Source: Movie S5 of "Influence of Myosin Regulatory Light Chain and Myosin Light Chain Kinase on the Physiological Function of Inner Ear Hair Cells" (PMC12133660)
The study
The authors apply inhibitors of non-muscle myosin II and of myosin light chain kinase (MLCK) to hair cells of the bullfrog saccule, and test the mechanics, spontaneous motion and transduction of their hair bundles; they also test hearing in mice.

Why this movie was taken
It is the treated member of a before, treatment and washout set. The saccule, with its otolithic membrane removed, sits in a two-compartment chamber (perilymph below, endolymph above), and no mechanical stimulus is described for these recordings. It was filmed 15 min after treatment with 2 µM MLCK inhibitor peptide 18. Single grey-scale panel, upright microscope with a 60X water-immersion objective and high-speed camera; no fluorescent marker is described. The label "15 min after peptide" is present in the first frame and absent from the last. Camera rate 1000 frames per second, stated duration 8 s; the file has 2400 frames. No scale bar or clock is visible in the frames supplied.

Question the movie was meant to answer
Does a hair bundle move spontaneously at this time after the peptide, and if so, how?

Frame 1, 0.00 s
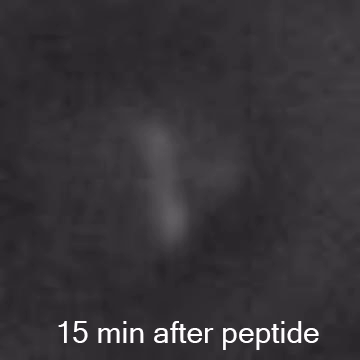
This is the mechanosensory hair bundle of a bullfrog saccular hair cell, a staircase of actin-filled stereocilia beside a kinocilium, standing in endolymph with its otolithic membrane removed. From other work, tip links join neighbouring stereocilia and pull on transduction channels. Deflection toward the tall edge tightens the links and opens channels, and the entering Ca2+ helps channels close and lets adaptation motors, probably myosin-1c, slip and climb again. Channel gating softens the bundle enough that this feedback can drive it back and forth with no stimulus, using the cell's own energy.

The experiment asks whether that activity also depends on MLCK, which phosphorylates the regulatory light chain of non-muscle myosin II. Peptide 18 should reduce this phosphorylation and so myosin II contractility, perhaps altering tension at the apical surface or the bundle's resting position; that link is a hypothesis here.

At 15 min of treatment, the bundle is still a compact, elongated structure, visible without a label. In top-down views of other bullfrog saccules, the tallest row of stereocilia shows as an elongated bright feature and the kinociliary bulb as a grey circle beside it [PMC3313926]. The rounded, fainter patch beside this bundle is therefore probably the bulb, so the tall edge should face it and channel opening should carry the bundle that way. The bundle has not grossly splayed or collapsed, but one frame cannot tell whether it is oscillating, still or held to one side.

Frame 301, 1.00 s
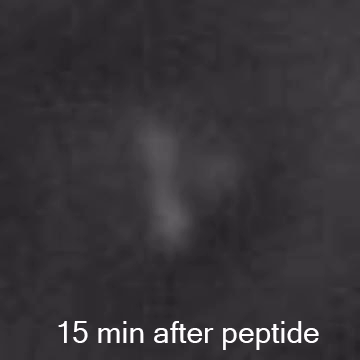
The hair bundle is quiet over this second. Its two ends keep their places, and the remaining side-to-side jitter neither repeats nor lasts, so the slightly broader end at 1.00 s is not an excursion. In other work, spontaneously active bullfrog saccular bundles oscillate at about 10 to 80 Hz with swings of 20 to 100 nm [PMC3313926].

The quiet is meaningful because, in the pre-treatment recording, what looks like the same bundle oscillated plainly: about four times per second of playback it jumped toward the probable kinociliary bulb, stayed there briefly and fell back. Here the bundle's sideways scatter is only about a quarter as large, and no such jump occurs.

The transduction and adaptation machinery that drove those jumps has therefore stopped cycling, or cycles far more weakly. If the peptide is responsible, reduced myosin II activity may have shifted resting tension or bundle position out of the range where channel gating and adaptation sustain oscillation; this is a guess. The bundle remains compact, so gross disruption is unlikely to explain the stillness, although tip links can be lost without the stereocilia splaying.

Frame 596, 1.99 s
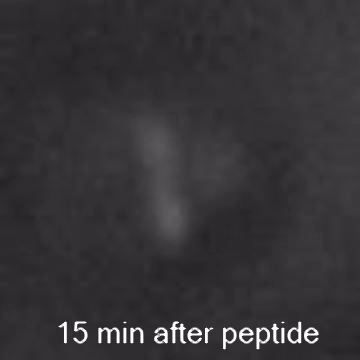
The hair bundle still shows no sustained spontaneous movement. The largest deviation is a slight shift of both ends toward the probable kinociliary bulb at 1.44 s, less than half the size of a pre-treatment stroke. It is gone in the next image, whereas those strokes held the far position for several images, so it is more likely jitter than an active stroke. The slight lean of one end at 1.99 s is also within this jitter. Two seconds of playback without a lasting step or steady drift argues against slow switching between two positions, and against progressive collapse. Nanometre-scale movement, including thermal jitter, could still be hidden in the blur.

A quiet bundle need not be a passive one. Its adaptation motors may still hold tension on the tip links, with the channels settled at a stable open probability instead of cycling; whether reduced MLCK activity put it there is a guess. Lost tip links would also stop the motion: in other work, breaking them with a Ca2+ chelator made frog saccular bundles jump in the positive direction and fall quiet for minutes, until a push in the negative direction restored oscillation [PMC7720144]. This recording starts long after any such jump, so it cannot rule that out.

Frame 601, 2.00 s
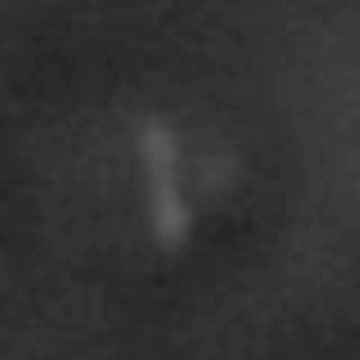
The hair bundle makes no stroke in this step. The slight lean at 1.99 s is gone at 2.00 s, and the small shift of the bundle between the two images is within the jitter seen throughout. It coincides with removal of the caption, when compression can redraw the blurred outline. The caption's disappearance does not mark washout, so the cell should still be in peptide.

In other work, the fast strokes of active saccular bundles, driven by channels opening or closing together, take only milliseconds to about ten milliseconds, so a neighbouring pair could in principle catch one. Before treatment, what looks like this bundle moved about five times farther in a stroke than it does here, and its two ends and the probable kinociliary bulb moved together and stayed displaced for several images. The step here has none of that, so a stroke of the earlier size did not occur; a much smaller one cannot be excluded. This pair leaves the role of MLCK undecided.

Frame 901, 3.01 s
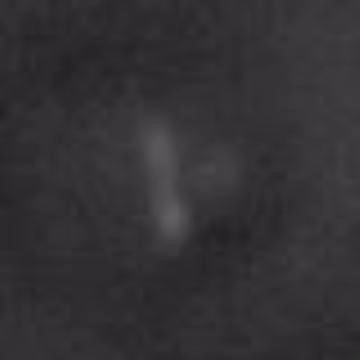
The hair bundle stays put through this interval. Both ends hold their places, and no deviation lasts beyond an image or two, so there is no sign of a channel-driven stroke. The probable kinociliary bulb looks rounder at 3.01 s but only flickers in outline. It makes no excursion here, whereas in the pre-treatment recording it moved with the stereocilia at each stroke.

The playback speed matters for the rate of oscillation but not for the verdict. If the file runs in real time, the earlier rhythm was about four cycles per second; if its roughly 480 distinct images are consecutive 1-ms camera frames, it was nearer 70, and each recording covers only about half a second. Either way, the pre-treatment bundle completed about twelve cycles in three seconds of playback. This bundle has completed none, so it is not simply resting between strokes of its earlier rhythm while its adaptation motors restore tip-link tension. The cycle itself has stopped, slowed greatly or shrunk below what can be seen. The change goes with peptide treatment, but that alone does not prove the cause.

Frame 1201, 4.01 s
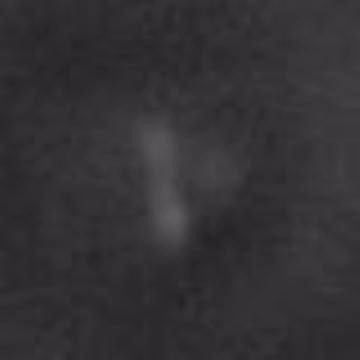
The hair bundle remains without visible spontaneous movement. Both ends hold their places through the interval, and the slightly thicker half at 4.01 s is not a displacement of the bundle. What remains is image-to-image jitter that is larger along the bundle's long axis than across it. An active stroke should do the reverse, since before treatment the stereocilia moved across that axis, toward and away from the probable kinociliary bulb. The jitter is therefore better explained by recording noise or slight vibration than by channel gating.

This fits a bundle settled at one operating point, but position alone cannot say whether its channels are mostly open, mostly closed or damaged. In other cells, MLCK is switched on by Ca2+-calmodulin, so Ca2+ entry could in principle link transduction to myosin II tension at the apical surface. The peptide might break that link. This is a guess: losing oscillation between the pre-treatment recording and this one is consistent with it, but does not show that myosin II is the step that failed.

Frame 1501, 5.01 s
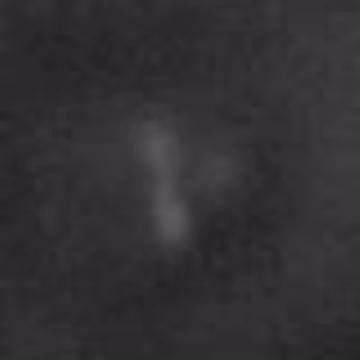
The hair bundle again shows no resolvable spontaneous movement. Both ends keep their places from 4.01 to 5.01 s, and the thicker half seen at 4.01 s has slimmed without any displacement of the whole bundle, which supports reading it as flicker. In other work on bullfrog saccular bundles, the stereocilia pivot at their bases and move nearly in unison, held together by their lateral links and coupled by the surrounding fluid. Before treatment, what looks like this bundle behaved that way: its two ends and the probable kinociliary bulb went across the long axis and back together. Nothing like that coordinated excursion appears here.

The bundle therefore still fits a quiet state, or one moving far less than before. A rhythm like the earlier one would have been detectable at about a fifth of its former size, so the loss is large rather than a mild damping. Probably the channel-gating and tip-link forces are balanced at a stable position, but stillness cannot reveal how peptide 18 could have set that balance.

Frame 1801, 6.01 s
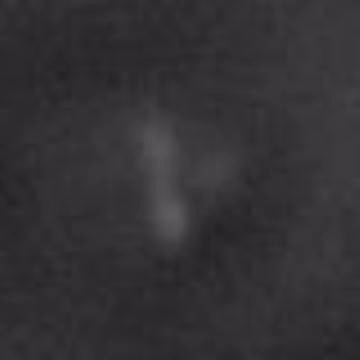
The hair bundle still makes no spontaneous movement I can resolve. Both ends hold their places from 5.01 to 6.01 s and the middle keeps its width, so the stereocilia are neither drawing together nor spreading. The probable kinociliary bulb stretches slightly toward the bundle at 6.01 s, but its outline has varied throughout and the stereocilia do not move with it, so this is not evidence of a moving kinocilium.

The lack of slow drift says little about how the peptide acts. Blocking MLCK only stops new phosphorylation; in other cells, myosin phosphatase must then remove existing phosphate from the light chains, usually over tens of seconds to minutes. At 15 min the cell has probably approached a new balance, so any peptide-induced change in apical tension could already be complete. This recording would then show its outcome: compared with the pre-treatment recording, the bundle has lost its rhythm. It cannot show where the resting position moved, because the view itself may have shifted between the two recordings.

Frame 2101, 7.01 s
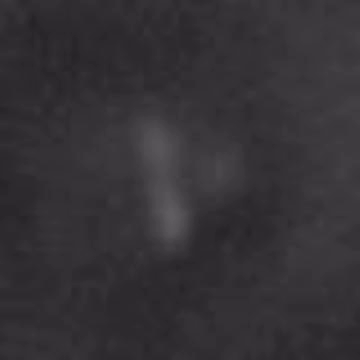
The hair bundle stays at one resting position, with no spontaneous movement I can resolve. A faint wavering between 6.01 and 7.01 s is partly shared by both ends, but it is small, does not outlast an image or two and has no rhythm, so it does not look like an active pivot of the stereocilia. Residual thermal movement of the bundle or vibration of the recording could both produce it. The probable kinociliary bulb is more compact again at 7.01 s, which continues its earlier flicker.

A quiet bundle can arise in more than one way. In other work on frog saccular bundles, a large deflection toward the tall edge leaves a temporary offset during which oscillation stops and later returns, so position and Ca2+ set the bundle's dynamic state [PMC3591416]. Reduced myosin II tension at the apical surface might impose such a bias and hold the channels mostly open or mostly closed, though this is a guess. If so, a small opposing deflection should revive oscillation, whereas broken tip links should leave the bundle unresponsive unless they re-form. This movie applies no such test. A cell that was quiet from the start is unlikely, because what looks like the same bundle oscillated before treatment.

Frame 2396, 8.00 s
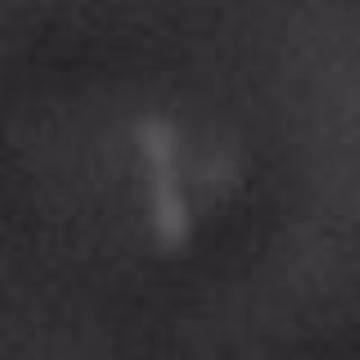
The hair bundle ends the recording in the position where it began, with no spontaneous movement I can resolve. From 7.01 to 8.00 s both ends keep their places; one brief sideways shift near 7.49 s, away from the probable kinociliary bulb, is gone in the next image and is too small and short for a stroke like those before treatment. At this time after the peptide the bundle is therefore quiet, or moves far less than it did.

Another cause deserves weight alongside reduced myosin II tension. Peptide 18 is short and strongly positively charged, and in other work the positively charged drug gentamicin, which blocks transduction channels, abolishes bundle oscillation in this organ [PMC3313926]. If the peptide reached the stereocilia, it could perhaps quiet the bundle this way without acting through MLCK. Recovery after washout would fit both routes, so it would argue against lasting damage but not single out MLCK. An unrelated inhibitor helps: in the study's companion recording, the MLCK inhibitor ML7 did not abolish strokes but made them rare and kept the bundle mostly on one side. That is consistent with MLCK helping to set the operating point, without showing that peptide 18 acts only there. Measuring transduction current or light-chain phosphorylation could help separate the routes.

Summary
The bundle is a bullfrog saccular hair cell's force sensor. From other work, tip links between stereocilia pull on transduction channels, and Ca2+ entering through them promotes channel closure and lets adaptation motors slip. Channel gating softens the bundle, so this feedback can drive unprompted oscillation. The experiment asks whether this activity also depends on MLCK, which phosphorylates the light chain of myosin II. How myosin II would act on the bundle, perhaps through tension at the apical surface, remains a hypothesis.

From 0.00 to 8.00 s of playback, 15 min after peptide 18, the bundle stayed compact and kept its place. It made no rhythmic or sustained movement, only small image-to-image jitter, with brief single-image shifts at 1.44 and 7.49 s. What looks like the same bundle made about 33 strokes before treatment, roughly four per second of playback, and oscillated again with similar size, less regularly, 15 min after washout. The peptide period therefore coincides with a reversible loss of oscillation. That makes a cell quiet from the start, or lasting damage, unlikely. Altered tension, an offset that holds channels mostly open or closed, reversible channel block, or tip links lost and re-formed remain possible.

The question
Answered for this recording: the bundle does not oscillate detectably. Through the whole file, its sideways scatter is about a quarter of that before treatment. A rhythm like the earlier one would have been detected at about a fifth of its former size, and fast cycles of the former size would have shown as scatter even if the images were too sparse to follow them. Swings much smaller than this, and thermal jitter, could still be hidden by blur and compression. The playback speed is uncertain, so the earlier rate could be about 4 Hz in real time or nearer 70 Hz if the images are consecutive camera frames; this does not change the comparison. Loss and return across the set link the quiet to the peptide period, but in one cell, and do not prove that MLCK or myosin II is the cause.

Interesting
First, the faint patch beside the bundle is probably the kinociliary bulb. Other top-down views of this organ show the bulb as a grey circle beside the bright tallest row [PMC3313926], and in the pre-treatment and washout recordings the patch moved with the stereocilia. Before treatment the strokes were brief jumps toward it, so they were probably channel-opening movements from a mostly closed position. Confidence is fairly high; focusing through the bundle or labelling tubulin would test it.

Second, an unrelated MLCK inhibitor points to a shifted operating point. In the ML7 set, the bundle jumped toward the bulb side about 20 times in 8 s before treatment, spending about a quarter of its time there. After ML7 it spent about nine tenths of its time there, with only three brief returns, and frequent strokes came back after washout. Peptide 18 might push a bundle all the way to that side, with channels mostly open and no returns. This is a guess, because the resting position here cannot be compared with the one before treatment. A small steady push toward the short edge during photodiode recording would test whether oscillation revives, and transduction currents would show whether the channels are open, closed or blocked.

Third, the bundle's ends are brighter than its middle throughout, and they already were before treatment, so the peptide did not create this. Stereocilia near the ends might be tilted or lie at a different height. Confidence is low; sharper imaging with actin labelling would test it.

